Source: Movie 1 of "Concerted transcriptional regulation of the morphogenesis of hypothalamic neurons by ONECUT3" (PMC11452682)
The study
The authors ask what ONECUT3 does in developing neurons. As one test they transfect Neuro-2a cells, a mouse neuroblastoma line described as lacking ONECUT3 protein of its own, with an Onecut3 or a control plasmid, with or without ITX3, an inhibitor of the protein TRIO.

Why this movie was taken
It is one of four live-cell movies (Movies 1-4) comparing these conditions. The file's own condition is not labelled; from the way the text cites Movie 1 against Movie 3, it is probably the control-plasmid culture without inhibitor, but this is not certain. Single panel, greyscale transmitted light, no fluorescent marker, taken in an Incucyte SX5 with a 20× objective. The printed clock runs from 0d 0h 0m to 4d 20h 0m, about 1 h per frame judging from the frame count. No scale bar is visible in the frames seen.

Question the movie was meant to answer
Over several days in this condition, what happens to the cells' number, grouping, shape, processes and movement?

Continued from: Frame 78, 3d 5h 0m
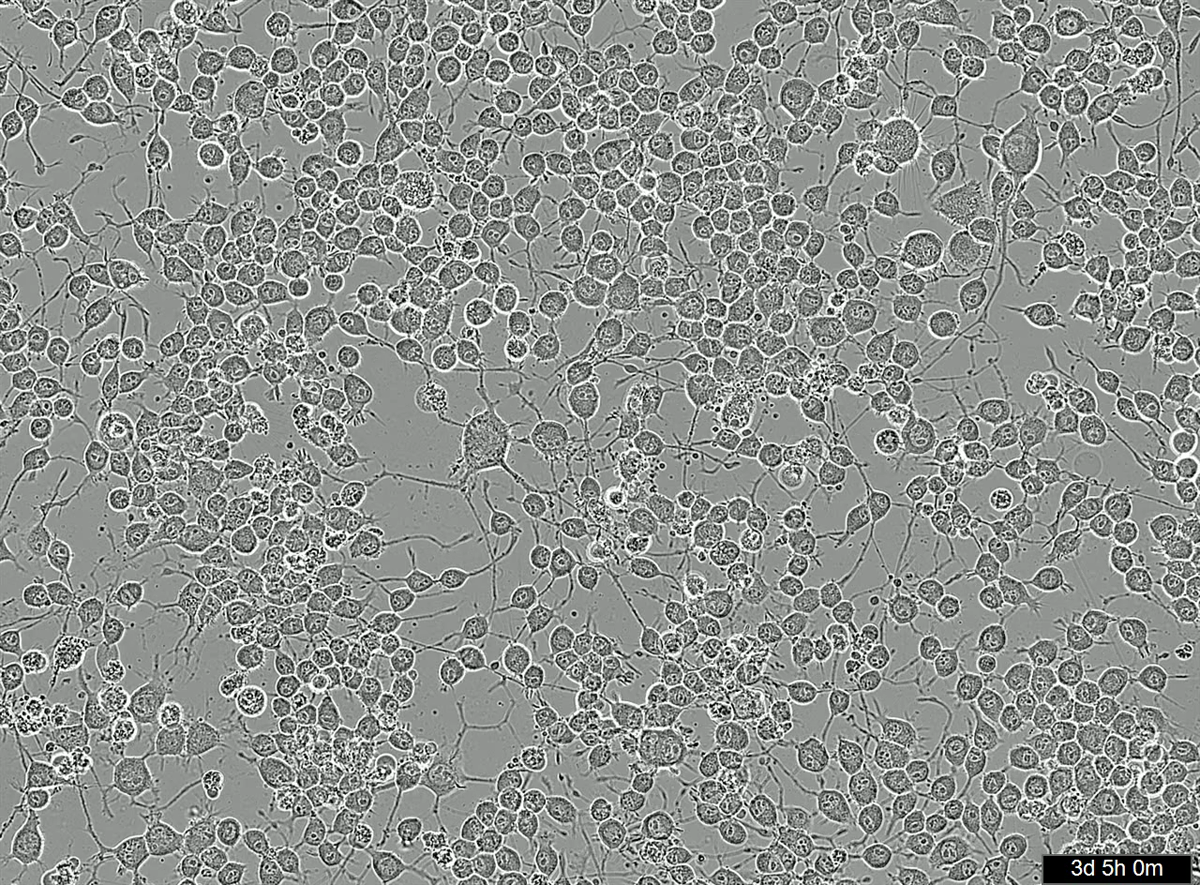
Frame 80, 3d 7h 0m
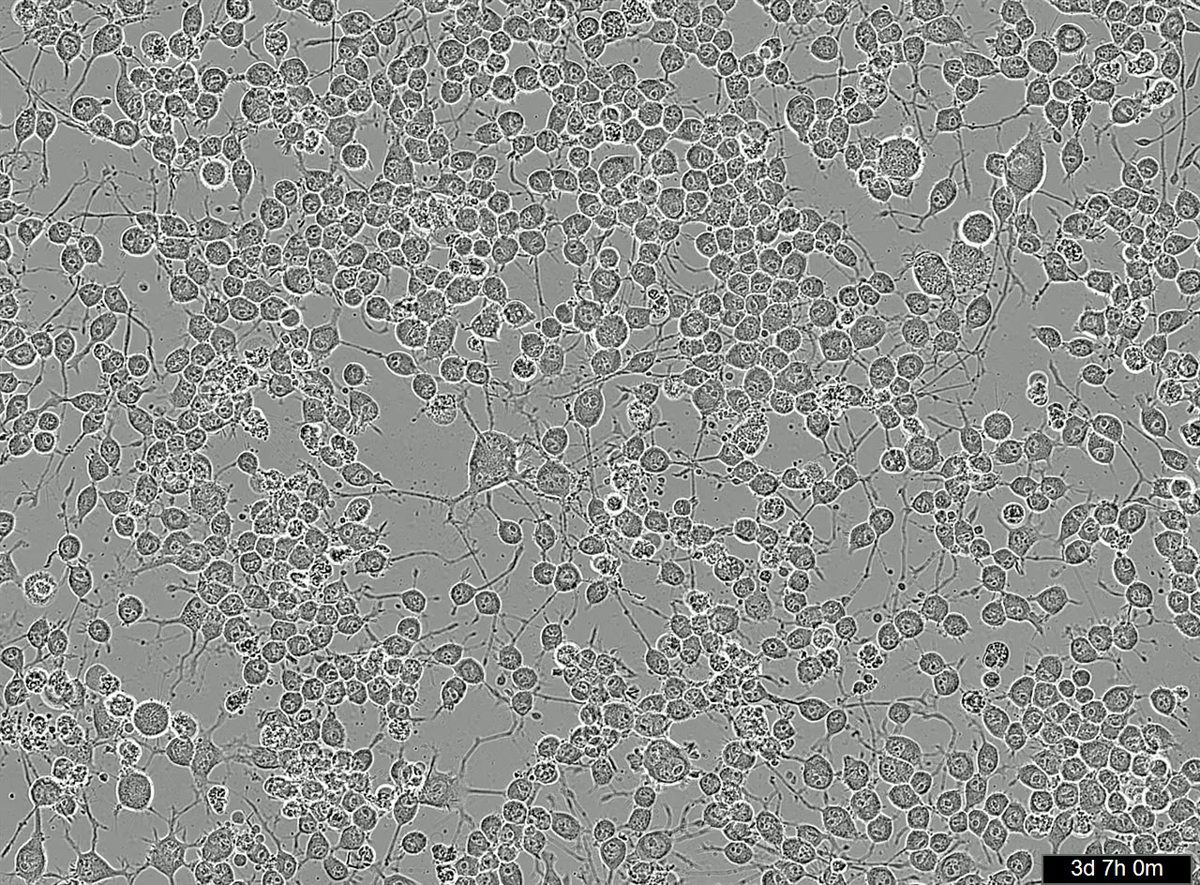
The giant cells' fates now diverge, while the network around them barely changes. Near the right side, one of the two presumed daughters stays flat, pressed against an older large neighbour. The ragged one lets go again: it is granular and rounded with spikes at 6h and a smooth sphere by 7h. That sphere is about three-quarters of the mother's diameter, roughly what half her volume would give, which supports division. A second rounding only two hours later is too soon for another cycle and points to unstable adhesion or stress.

The giant that rounded among retraction fibres at 5h is still round at 7h, with no daughter pair. Its longer rounding would fit a delayed mitosis, but also loss of adhesion without mitosis.

In the lower-left group, the pair born by 5h stays spread. Two other large cells beside it, still spread at 6h, are smooth spheres at 7h, so several neighbours round within hours of each other and mitotic entry is the simplest reading.

The polarised cell's process and the central giant's branches persist. Debris remains widespread, without a clear net change in number.

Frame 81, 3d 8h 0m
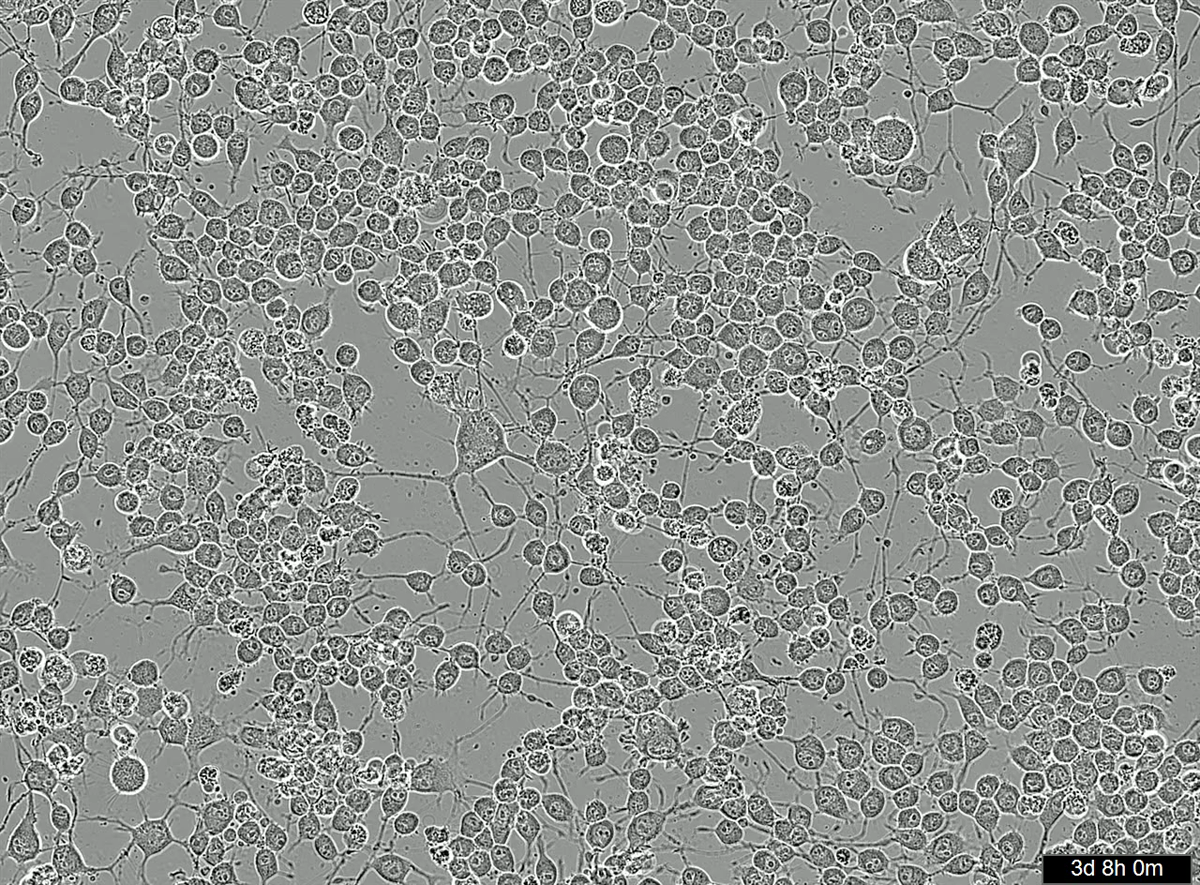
Mitosis continues among the oversized lower-left cells while the smaller cells' network holds. The upper of the two spheres there is replaced within the hour by two touching cells, one still rounded and one flattened, which fits cytokinesis with daughters respreading at different speeds. The lower sphere stays round among fine fibres.

Near the right side, the smooth sphere of 3d 7h is gone from its place. Angular, granular cells with spiky edges now lie against the older round neighbour, so the sphere has probably respread on or beside its presumed sister; the hourly sampling cannot separate the two bodies with certainty. The giant that rounded among retraction fibres at 5h is still a sphere.

A large cell in the lower-central island contains two nucleus-like bodies in both frames. That gives more direct support for failed cytokinesis as one source of giants, although cell fusion could also produce it.

The polarised cell's thick process and the central giant's long branches persist. Debris remains widespread, with no clear net change in number.

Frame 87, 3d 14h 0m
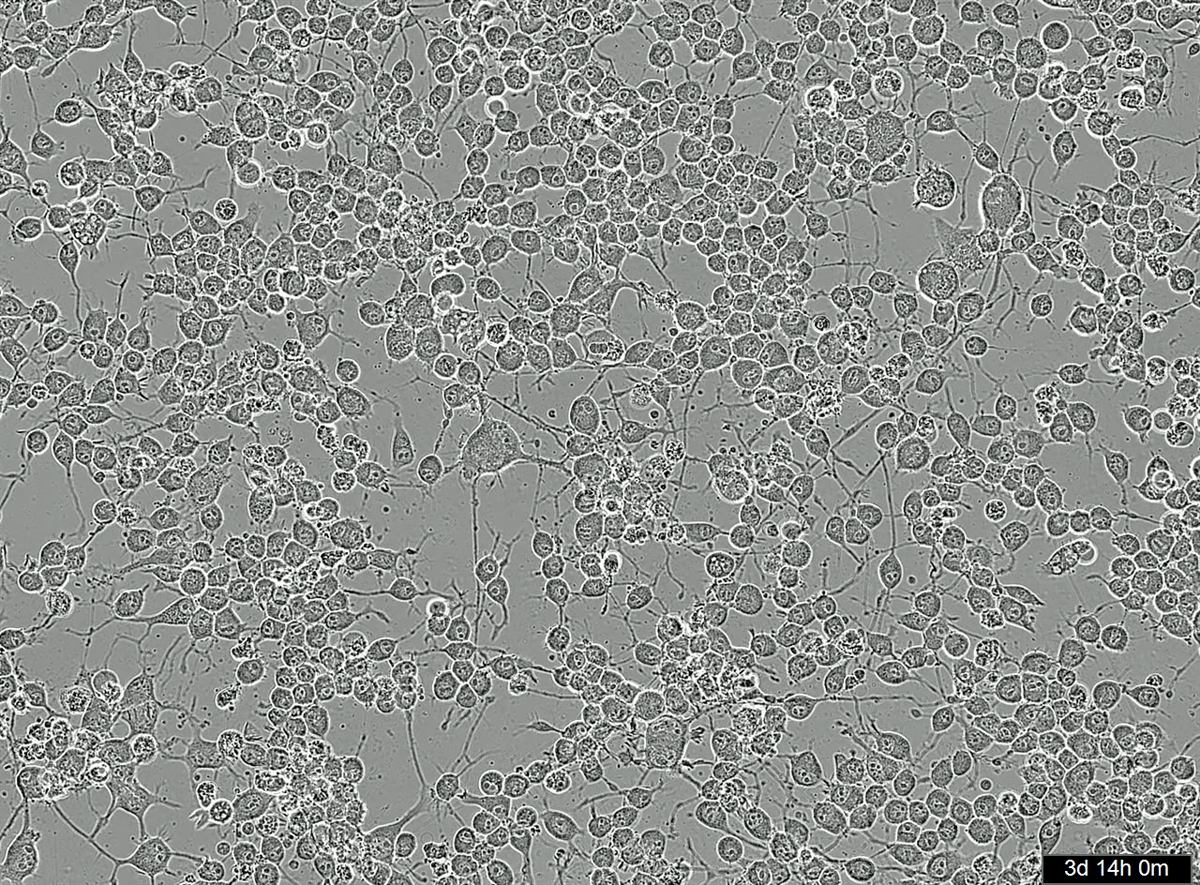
The cells now sustain some long processes for hours even though others collapse, so the network is partly stable rather than simply exploratory. In the lower right, a soma with a long, straight process pulls into a spindle and keeps that process from 3d 8h to 14h, consistent with microtubule support and tension on a distant anchor. By contrast, the central giant's branch across the gap forks and thins from 11h and by 14h is only a short stub ending at a small round cell, and its soma becomes rounder while the downward process remains. Adhesion or cytoskeletal support is therefore probably regulated branch by branch.

The remaining lower-left sphere is replaced by two touching cells at 9h, which then grow processes and join a chain, so division again fits. The giant near the polarised cell stays round from 5h to 10h and flattens by 11h as one body. That is several times longer than the cells that gave pairs, as expected of a stalled mitosis that exits without cytokinesis, though rounding outside mitosis is possible.

An angular cell among the right-hand giants rounds into a spiky body at 12h and becomes a coarsely granular sphere by 13-14h, suggesting stress or early death. Overall number shows no clear net change, consistent with a plateau.

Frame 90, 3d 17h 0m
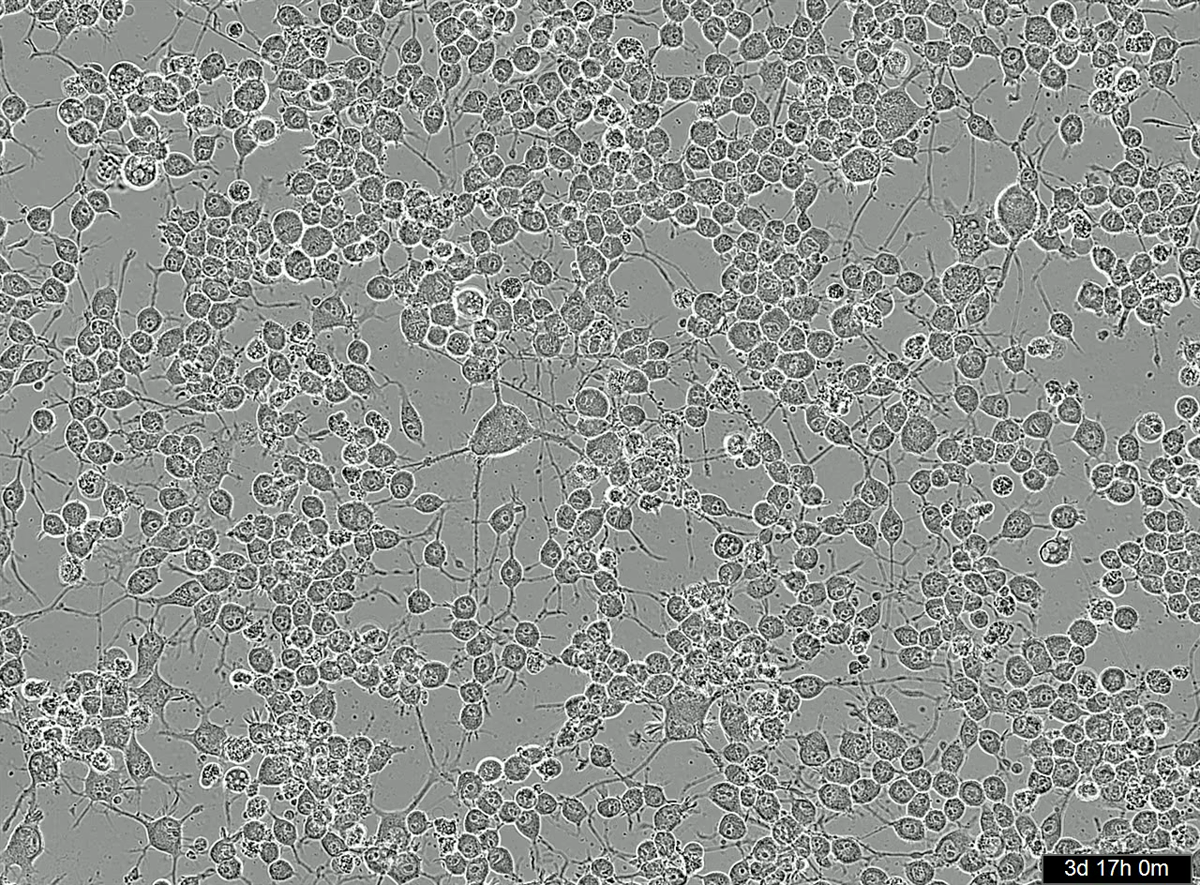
The central giant cell rebuilds its branched shape within about three hours, so the branch loss by 3d 14h was a partial, reversible retraction. Its rounded soma becomes triangular by 15h, with a thick process upward to the neighbouring island. The stub left facing the gap lengthens about threefold between 14h and 16h, and by 17h is long and taut, ending near the cells opposite. A small round cell stays at its tip and moves away as it grows, so towing is a strong possibility alongside growth. The downward process persists throughout, perhaps supporting the soma while microtubules enter the new branch; none of this is visible here.

Near the right side, the granular sphere is not lost. By 15h it lies across the gap at the edge of the opposite island, so it had probably come loose; by 17h it has spread again among short adhesive spikes, so the cell has not died. The polarised cell's soma slides along its own thick process toward the fork, shortening the shaft from one end.

In the island above the giant, a vesiculated, bright-rimmed cell stands out at 16-17h and is probably dying. Net number remains near plateau.

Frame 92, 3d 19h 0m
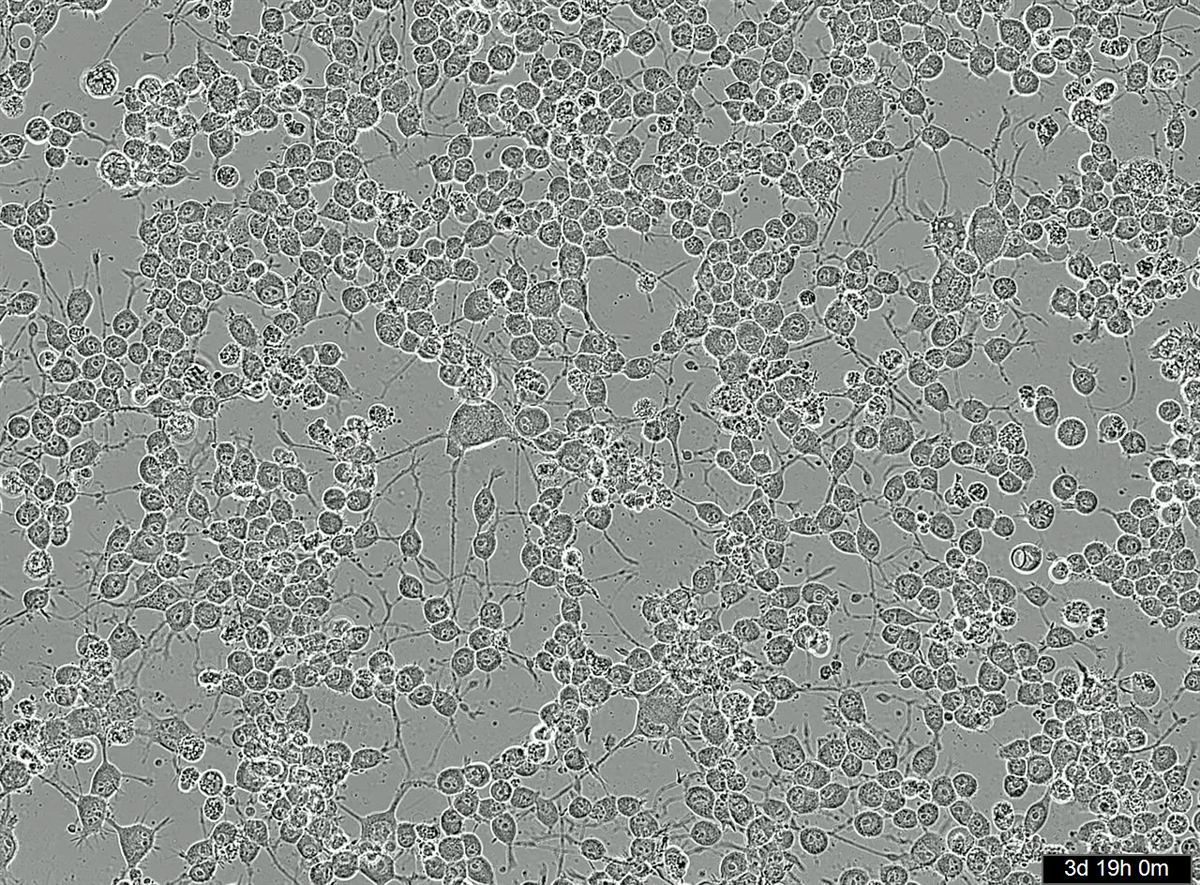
Death and process building run side by side in the central gap. The spindle cell lying alone there at 17h is gone by 18h, and a vesiculated round body sits almost where it was. By 19h that body is smaller, with little fragments beside it. Rounding, blebbing and breakdown within two hours fit apoptosis, probably with caspase-driven cutting of the cytoskeleton and adhesions, though the switch itself fell between frames.

The central giant keeps its new branch across the gap and its downward process. The vesiculated cell above it apparently shifts down onto its upper edge, as a loosely attached dying cell might, so the upward process is now either hidden or shortened. Below the gap, a small cell sends up a thin process that is forked by 19h and ends near the giant's branch, suggesting active outgrowth.

Near the right side, the polarised cell loses its long thick process by moving into it: since about 3d 10h its soma has slid roughly one soma length toward the fork, and it now sits there, flatter and oval, with little shaft left. Contraction toward the anchored end would reverse the towing that lengthened this process earlier. Net number stays near plateau.

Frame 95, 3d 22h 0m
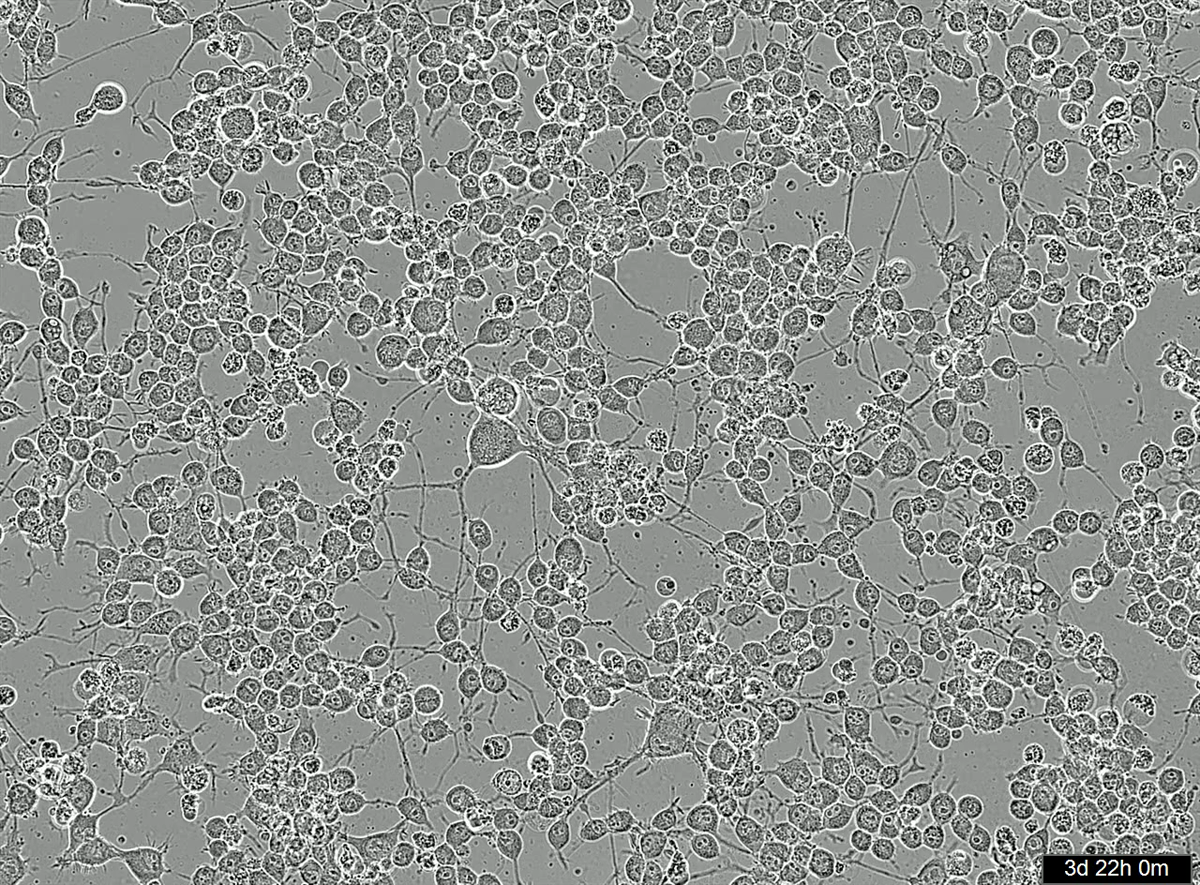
The cells are lengthening processes partly by moving their somata away from anchored ends. In the right-hand gap, a small cell that is compact and spiky at 3d 19h moves back toward the large-cell island. By 20h it has a thin process behind it, and this lengthens through 22h while its bulbous tip barely moves. Soma traction against an adhesive anchor, with membrane and microtubules filling the lengthening shaft, fits better than outgrowth led by the tip.

The central giant probably does something similar: as its soma shifts away from the gap, its cross-gap and downward branches come to share a short stem. Both persist, suggesting strong anchorage.

The bright-rimmed vesiculated cell above the giant is still intact, so its probable death is slower than I implied, or it is only stressed. By contrast, a refractile sphere near the right side becomes ragged by 20h and is no longer recognisable by 22h, suggesting death or detachment. Net number stays near plateau.

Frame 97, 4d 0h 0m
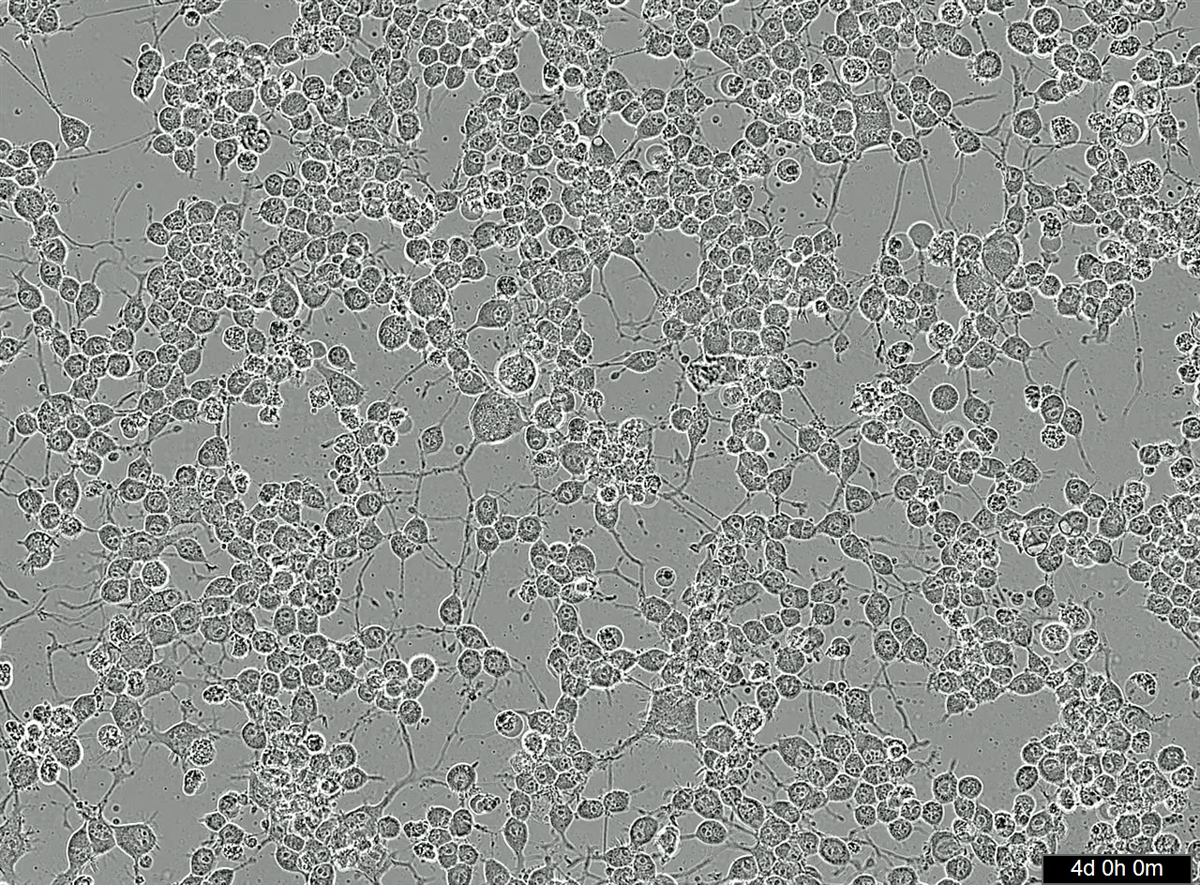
Death removes a large cell near the right side. The flat, angular, vacuolated cell beside the polarised one is still spread at 3d 22h, with strands from the opposite side ending on it. By 23h it has shrunk to a coarsely granular, rounded body, and by 4d 0h a clear, smooth blister lies against it. Collapse followed by blistering fits death that turns lytic. The strands it held still cross the gap, so their other anchors survive. The polarised cell itself remains as a large oval soma touching another giant, without its former long shaft.

A cell facing the right-hand gap leaves a thin, beaded thread beyond its short branches, probably a stranded or degenerating process. One of a nearby pair shortens its long extension after that no longer reaches the opposite island.

The central giant becomes rounder and draws in its rightward point, yet keeps the shared stem feeding its cross-gap and downward branches, so anchorage still differs between branches.

A smooth sphere appears in the right-hand cluster by 4d 0h, consistent with mitotic entry but not proof of it. Nearby cells develop large, clear vacuoles, and granular bodies remain widespread. Both suggest stress, with net number still near plateau.

